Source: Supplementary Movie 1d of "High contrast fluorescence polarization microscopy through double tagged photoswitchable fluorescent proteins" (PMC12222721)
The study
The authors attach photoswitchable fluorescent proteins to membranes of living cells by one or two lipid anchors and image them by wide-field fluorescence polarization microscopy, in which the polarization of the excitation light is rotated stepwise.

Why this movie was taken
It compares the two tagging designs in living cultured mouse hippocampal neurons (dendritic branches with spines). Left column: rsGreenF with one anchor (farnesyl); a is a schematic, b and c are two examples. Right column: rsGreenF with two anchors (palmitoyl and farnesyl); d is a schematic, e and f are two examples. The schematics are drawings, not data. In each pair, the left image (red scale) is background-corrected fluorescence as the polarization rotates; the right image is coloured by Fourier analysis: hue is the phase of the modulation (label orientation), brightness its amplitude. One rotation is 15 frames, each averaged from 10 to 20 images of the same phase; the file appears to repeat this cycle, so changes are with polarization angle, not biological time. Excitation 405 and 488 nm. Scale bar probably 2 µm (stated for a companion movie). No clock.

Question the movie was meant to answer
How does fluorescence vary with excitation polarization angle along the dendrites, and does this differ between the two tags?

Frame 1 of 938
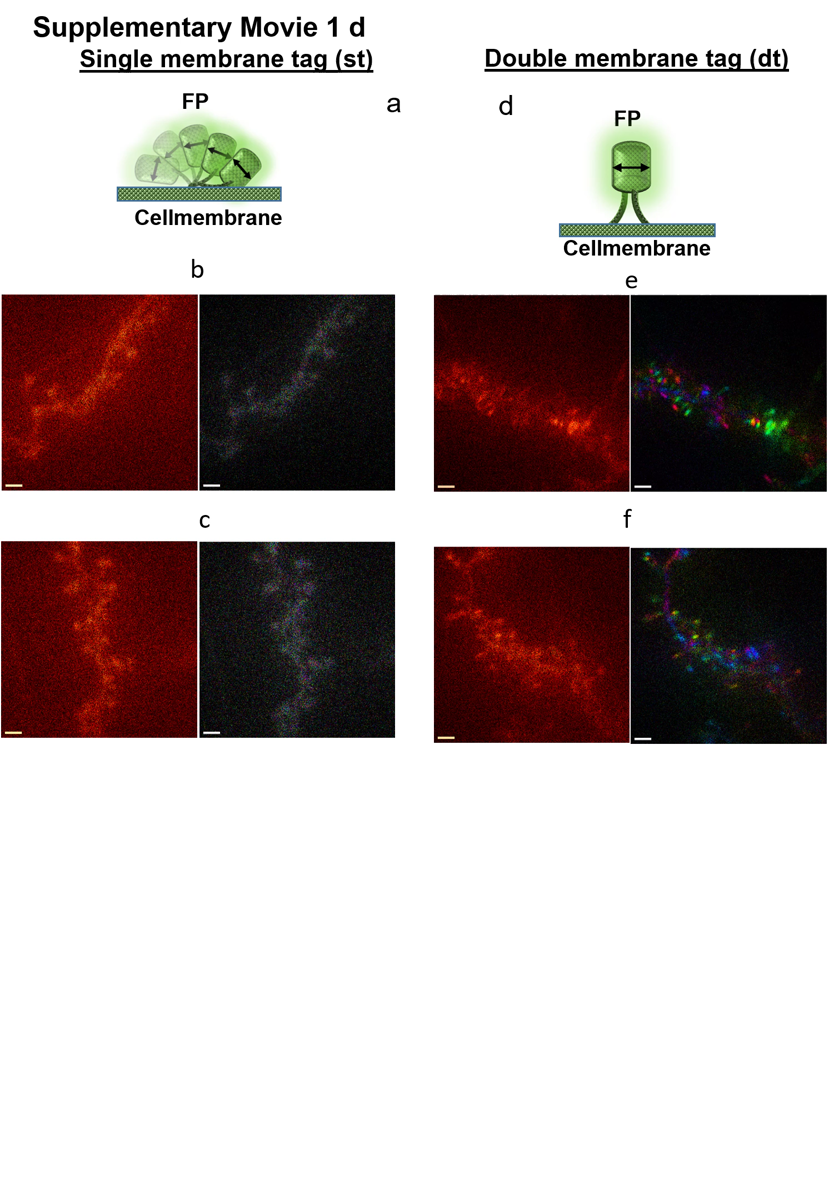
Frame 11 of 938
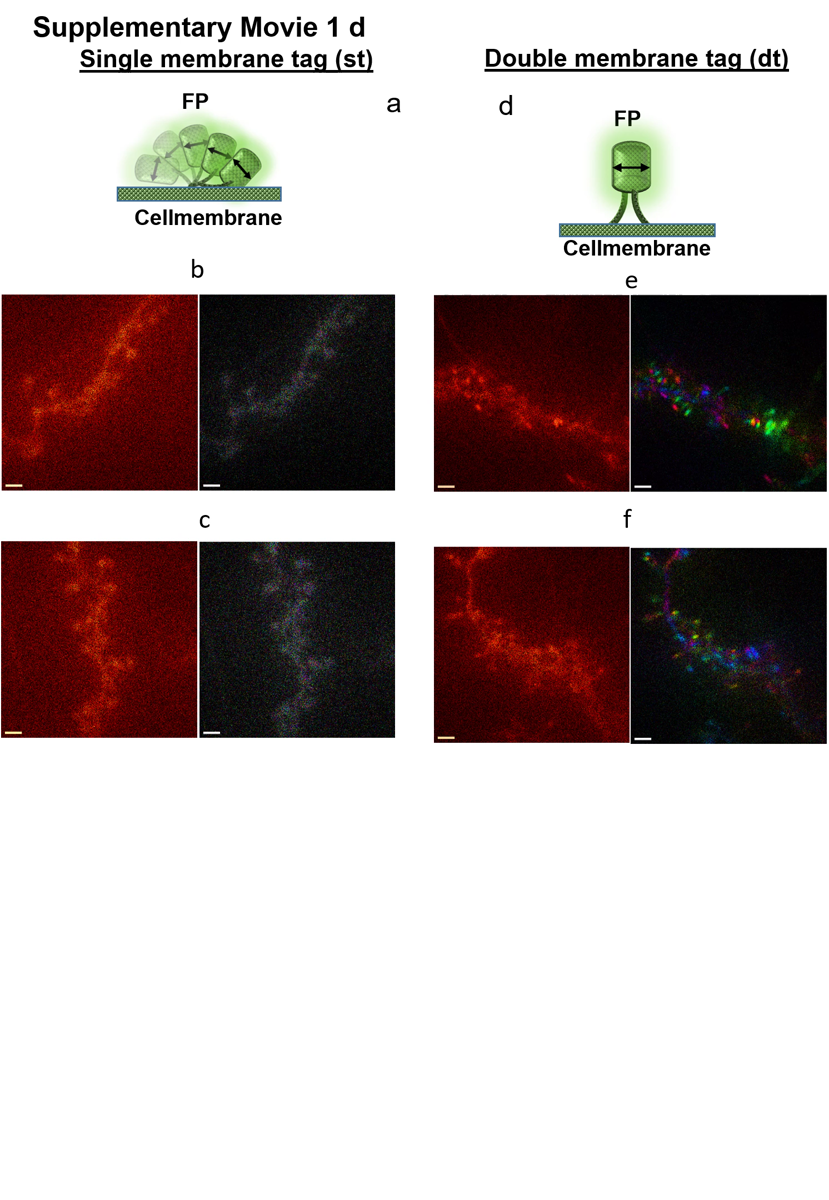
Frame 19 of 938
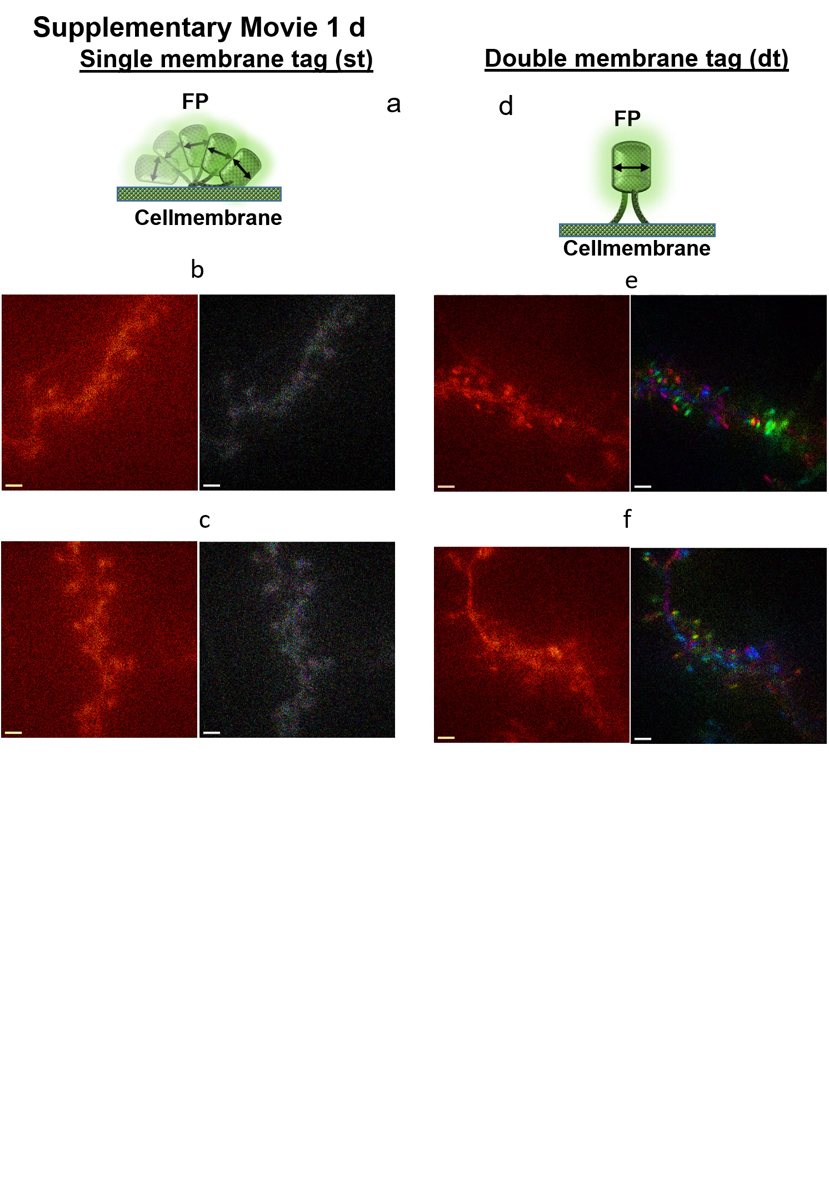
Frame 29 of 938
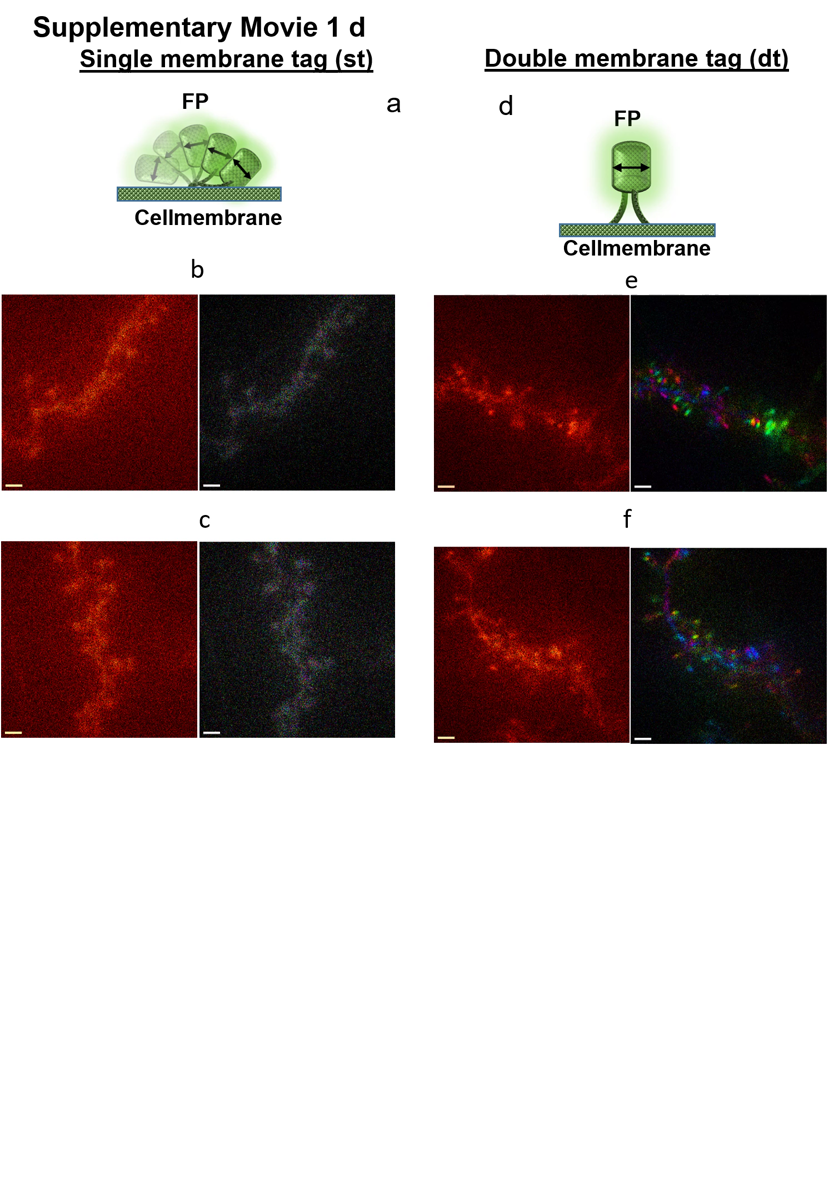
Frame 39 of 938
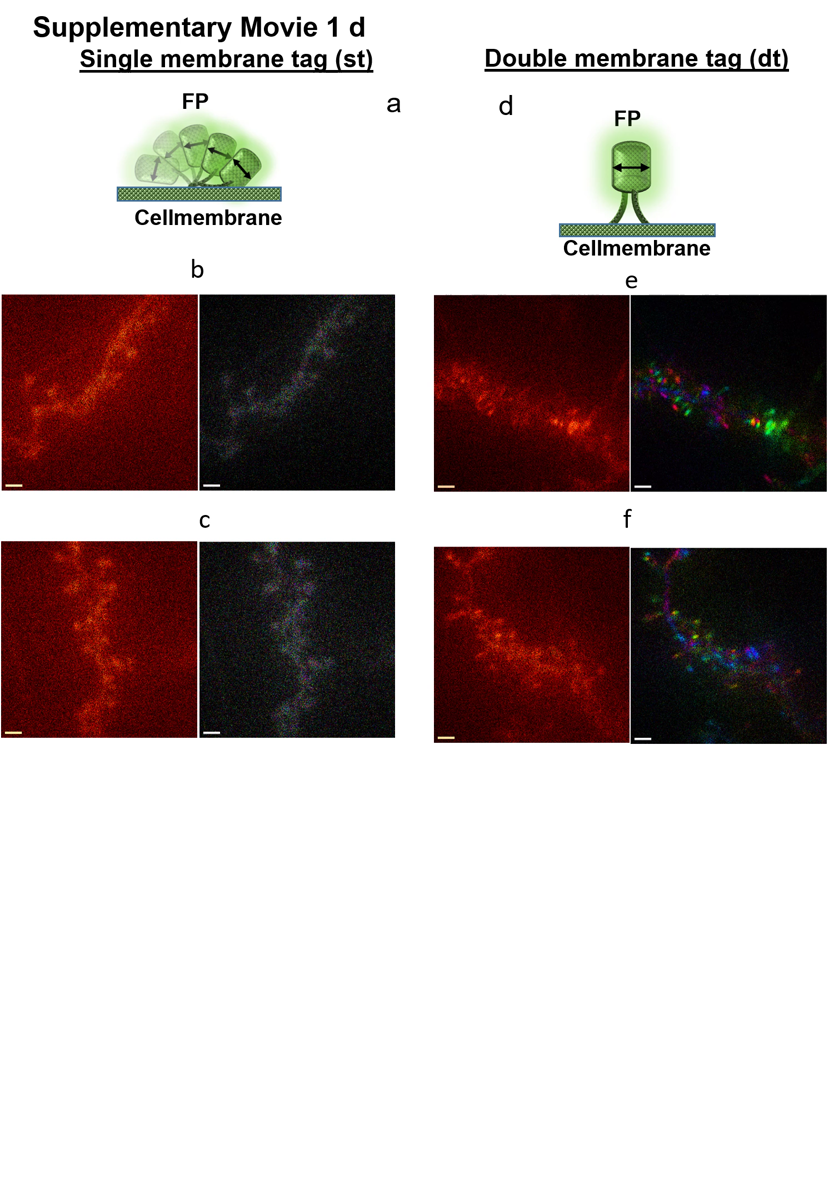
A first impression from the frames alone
The flat response of the single tag may partly come from label on internal membranes or in cytosol, not only from a swinging barrel. Single-tagged shafts look evenly filled and sit in a brighter haze, whereas double-tagged dendrites are patchy with a darker surround. Farnesylation alone is known to be a weak plasma-membrane signal; stable surface targeting usually needs a second signal such as palmitoylation. The second lipid could therefore change where rsGreenF is located as well as how firmly it is held. Label on small internal membranes facing all ways, or soluble label, would also give no net modulation. The notes considered fast swinging, mixed tilts and a magic-angle tilt, but not a difference in location.

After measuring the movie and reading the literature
One-lipid tag may also sit elsewhere in cells
A fluorescent protein held by one lipid barely responds to rotating polarized light in neurons; in two HeLa views from the same paper it fills the cell body with hardly any bright edge, so part of the difference may come from where the label sits, although this is untested in neurons.

The question is whether a protein held by one lipid looks flat under rotating polarization because it swings, or because much of it is not on the outer membrane. The deciding tests, a surface marker, a cytosolic fill and optical sections, are not in these files. In neurons the location idea is therefore untested, and the available clues went against it.

The flat response is real. The movie is one 15-frame cycle repeated. After noise correction, 3 of 3 single-tag neuron panels modulate by 1-3% and 3 of 3 double-tag panels by 20-35%. All 15 single-tag spine heads measured are at or below 0.074; 13 of 14 double-tag ones exceed that.

The two clues to location are weak. The haze is relatively brighter, but it lies outside the branch and mainly reflects dimmer branches. Even filling largely disappears as a difference once the cycle is averaged, and spine heads are about as bright as shafts for both tags. Wide-field blur means that a different location can be neither shown nor excluded.

HeLa cells are more suggestive. In 2 of 2 double-tag fields the edge is outlined; in 2 of 2 farnesyl-only fields the body is filled with almost no edge peak. The fields were not matched, and the edges were aligned differently for the two tags. The authors write that averaged images showed no major difference; our neuron averages agree, these HeLa fields do not.

Rings of membrane help with the palmitoyl-only tag. Relative to total light, 3 rings modulate about one third as strongly as 5 double-tag rings; relative to ring excess over haze, about one half. So light from elsewhere and weaker order may both contribute. The ratios are relative only, and these rings do not carry the farnesyl tag used in neurons. Whole-field modulation in single-tag HeLa panels was not negligible and overlapped the double-tag range, a result we could not assign.

Published work fits both parts. Farnesyl alone attaches weakly, mainly to ER, and needs a second signal to reach the surface. With membrane resolved, one-lipid eGFP is clearly dichroic and two-lipid eGFP more so; this is the nearest known result.

Verdict: observation partly confirmed; interpretation partly supported, as a missing control in HeLa and an open question in neurons. The principle is known, and its application to this comparison was not found in print. Co-expressing each tag with a surface marker and a fill, and measuring only resolved membrane, would decide it. The neuron control is absent from the cloning list, so its tail sequence should be checked first.

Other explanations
1. Weaker order only (authors' swinging barrel; also a linker difference or a tilt near the magic angle), about 35%. For: 3 of 3 palmitoyl-only rings stay weaker after haze removal; 15 of 15 single-tag spine heads are flat, and spine heads usually hold little internal membrane (established knowledge); no location difference in 0 of 3 neuron panels. Against: 2 of 2 farnesyl-only HeLa fields lack a clear contour; one-lipid eGFP is clearly dichroic elsewhere.
2. Location only, about 5%. It needs roughly 85-93% of branch light to be unordered (0.031/0.204 and 0.023/0.347; inference), spine heads included. The rings argue against it, for the palmitoyl tag only.
3. Soluble label filling the branch, about 5%. A wide-field fill should make shafts outshine small spines (inference), but the ratio is 1.1-1.2 for both tags. Bright spines were favoured in picking, so this is weak.
4. Display, background or signal level, about 5%. It explains much of the haze, not the flat response: a depth of 0.2 would be six to nine times the bound. The stack normalisation could remove a common modulation, not one differing between neighbouring spines.

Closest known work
NEAREST: PMC7881160 (opened by keyword passages). Monomeric eGFP with one or two lipid tags under polarization microscopy. Same: two lipids give stronger dichroism. Differs: one lipid still gives pronounced dichroism (tilt and spread about 25 degrees), on resolved membrane. Left as new: only the point that this paper's one-versus-two-lipid contrast, with these rsFP tags, may be partly a location effect.
PMC7893820 (opened): farnesyl alone is weak and mainly ER; a second signal is needed for the plasma membrane. No polarization data.
PMC7793866 (opened): a farnesylated protein has a freely diffusing cytosolic pool; surface enrichment depends on second signals.
PMC9278655 (opened): a CAAX-tagged red protein labels neuronal membrane and spines. This speaks against assuming that a C-terminal tag misses the dendrite surface; whether its tail has a second signal was not seen.
PMC12222721: the source.
Nothing applying the location confound to this comparison was found in 8 searches.

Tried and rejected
Haze as a sign of cytosolic label: it lies outside the branch and largely reflects a dimmer branch. Patchiness as a sign of location: averaged images are nearly equal. Cross-shaft profiles: wide-field blur prevents separating edge from fill. First ring fit: gave 0.83 and 1.83 for Movie 1a c from wrong centres with only about 3 counts of excess, and 0.47 for 1b c; redone with corrected centres.
Against a simply flat single tag: whole-field first-harmonic modulation of single-tag HeLa panels was not negligible (0.037 and 0.076 in 1b, 0.122 and 0.064 in 1c, 0.161, 0.066, 0.133 in 1a, noise about 0.01-0.02), against 0.105-0.714 for double-tag panels, so the ranges overlap. It was not used as evidence because regions away from cells modulate too, but its source was not settled.

